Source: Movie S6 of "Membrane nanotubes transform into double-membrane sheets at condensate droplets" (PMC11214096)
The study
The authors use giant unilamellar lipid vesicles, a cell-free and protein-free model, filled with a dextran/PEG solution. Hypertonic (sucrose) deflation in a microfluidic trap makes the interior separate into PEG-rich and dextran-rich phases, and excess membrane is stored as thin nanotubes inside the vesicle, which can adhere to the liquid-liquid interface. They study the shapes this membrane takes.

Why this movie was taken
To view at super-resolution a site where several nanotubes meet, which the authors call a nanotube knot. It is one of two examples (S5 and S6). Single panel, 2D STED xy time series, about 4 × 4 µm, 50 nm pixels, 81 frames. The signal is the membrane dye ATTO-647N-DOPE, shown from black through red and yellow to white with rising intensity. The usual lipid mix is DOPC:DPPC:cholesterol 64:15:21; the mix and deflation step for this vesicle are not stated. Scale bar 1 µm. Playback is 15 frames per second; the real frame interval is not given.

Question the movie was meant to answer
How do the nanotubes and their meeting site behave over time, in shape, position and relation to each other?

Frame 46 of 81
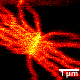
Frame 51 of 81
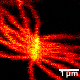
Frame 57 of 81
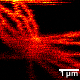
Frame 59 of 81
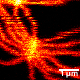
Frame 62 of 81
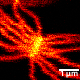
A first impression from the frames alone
The focus excursion separates the ridge from most flank tubes: a thin bent line continuous with the lower tube, as if one tube crosses or cinches the bundle. Seen: at frame 53 most flank tubes nearly vanish, while the ridge stays bright as a narrow bent line running into the lower tube. At frames 57-58 the upper and splayed tubes are visible and still converge, but no bright ridge lies between them. If the ridge were only the summed signal of flank tubes stacked in one plane, it should fade roughly with them. Inference: the ridge membrane may sit on one face of the bundle, as a tube passing under, over or around the others. A belt of this kind would hold the tubes without fusion and would explain a line junction of constant length. A tilted interface explains part of this, because the lowest crowded-flank tube also stays bright at frame 53 and the ridge is brighter toward its lower end.

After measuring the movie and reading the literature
A tube-wide line marks one nanotube knot
In one knot of membrane tubes, a brief focus slip (2 of 81 frames) dimmed most tubes by about half but left the bright bar sharp, so the bar lies at a different height and may be one tube lying across one side of the bundle; whether it ties the bundle together is untested.

The decisive tests, a side view of this knot and bleaching of one tube, do not exist in the material. The claim is therefore limited to one knot, seen through one focus slip in each direction.

The tubes rest on the boundary between two liquids, and where many meet there is a bright bar about 1 um long. Is the bar just many tubes added together, or a separate object? In frames 52-53 the focus moves one way, in 57-58 the other; these are the four dimmest of 81 frames. All frames share one palette, so brightness can be compared. In frame 53 tubes on both sides keep 48-65% of their signal and the bar 78-91%. The bar-to-flank ratio, 2.26 and 2.28 in frames 52 and 53, exceeds all 77 other frames. A tilted or gently curved surface underpredicts the bar by about a quarter to a third.

The profile across the bar has a broad base, which falls about 40% with the flanks, and a narrow peak, which grows by nearly half and sharpens. At the opposite focus the peak is low and broad at the bar's site. So the narrow part lies at a different height. It is as wide as a single tube and runs unbroken into the lower tube. Its signal is 1.2-1.4 lower tubes in frames 52-53, and a median of 1.23 (0.84-2.08) over 65 in-focus frames. One tube lying on one face is the simplest reading, but a little more than one is not excluded.

The first reader's observation is confirmed. The crossing tube is supported but not proved. The belt round both faces is not supported: no sharp second line appears at the other focus. A synthetic sharp line would have been found there, but a blurred one might not. Holding, lack of fusion and continuation into the upper tube are untested. The tilt is real and explains the bright lower-left tubes and the fading of the bar toward its top.

This is not shown to be general. In S7 a tube appears by eye to run along a bar across several loops, but its intensities do not confirm a whole added tube. In S5 core and arms dim together. S8 shows a thick knot but no single tubes, so a one-sided pile remains the main rival.

The paper already says that a tube can 'lock' others and sketches tubes one over another. What is left as new is the height and width of the bar in this one knot.

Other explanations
Tilted interface alone (under 5%): the tilt is real and explains the bright lower-left tubes and faded upper ones, but the ridge retains more than both sides, x1.3-1.5 above a plane or curved fit.
Sum of flank tubes in one plane (under 10%): the whole ridge should dim alike; instead the narrow part grew by nearly half while the base fell about 40%.
One-sided pile, or more than one strand, at the pinch (about 20%): for it, S8 shows a knot thicker than the tube layer, the in-focus excess is 1.23 tubes and reaches 2.08, and the paper calls the knot tubes squeezed together. Against it, the line is only one tube wide at best focus.
Local crease of the interface whose crest is the ridge (about 8%): should give a graded fall with distance, but in frame 53 flank retention is roughly flat from 0.2 to 0.8 um on the left. A very sharp crease is not excluded.
Display rescaling, saturation or bleaching (under 2%): shared palette; frames 54 and 59 return to normal.
Belt round both faces (about 10%, inside the single-tube reading): no second sharp line at the opposite focus, with limited sensitivity.

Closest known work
Nearest: PMC11214096 (opened, the source). Same: tubes entangle and lock others, lie one over another, and Fig. 5H/S7 shows a tube-like bar across loops. Left as new: in this one knot, the bright bar is a tube-wide line at a different height from the bundle, carrying roughly one tube's signal.
PMC6465328 (opened, selected passages; 2019 review of the same vesicle system). Same: nanotubes adhere to the liquid-liquid interface in a thin crowded layer. Differs: no knot, crossing or locking tube in the passages returned.
PMC3211838 (not opened; search abstract): mechanics of lipid nanotube junctions, no crossing tube.
Six searches gave no other paper on lipid nanotube knots. The authors' earlier STED paper on curved membranes in such vesicles did not come up and was not read, so prior report there is not excluded.

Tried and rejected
Against my reading or inconclusive:
- S5: core/ring ratio stays near 1.9-2.8 in almost all reliably located frames while total falls from 79k to 6.4k, so no separate core strand there; frames 39, 42-44, 47 and 54 mislocated. Some dim S5 frames are slightly higher than the brightest; not pursued.
- S7: bar excess over stem was 0.40-0.89 in 16 of 18 fitted frames (1.61 and 1.19 in frames 5-6, where the stem was dim), that is, less than one stem. Scale not linearised there, so not a tube count. An automatic bar/flank run mislocated several frames. S7 is used only by eye.
- Ridge excess over the lower tube ranges 0.84-2.08 in 65 usable frames, so the tube count is loose; the frame 53 value failed in that run (nan) and comes only from a check.
- Small focus wobble as a second test: peak and base correlate at -0.51 and peak/base with total at -0.43 over 77 frames. This agrees with separate heights, but fit trade-off produces the same sign and the extreme frames are all early (1-13), so it is not counted.
- Ridge position in 57-58 was set by hand. Over 125 positions and angles each, median peak was 8.3 and 9.3; maxima were 14.4 and 21.2, and the best narrow fits (up to 11) lay at the scan corner shifted toward the bright upper tubes. So 'nearly vanishes' holds for the ridge site, not for every placement.
- Injection control: lines of height 10, 15 and 25 came back as 15-18, 20-22 and 30-32, since they add to the existing 8-9. It tests in-focus strands only.
Rejected: display scaling and saturation; smooth tilt or curvature.

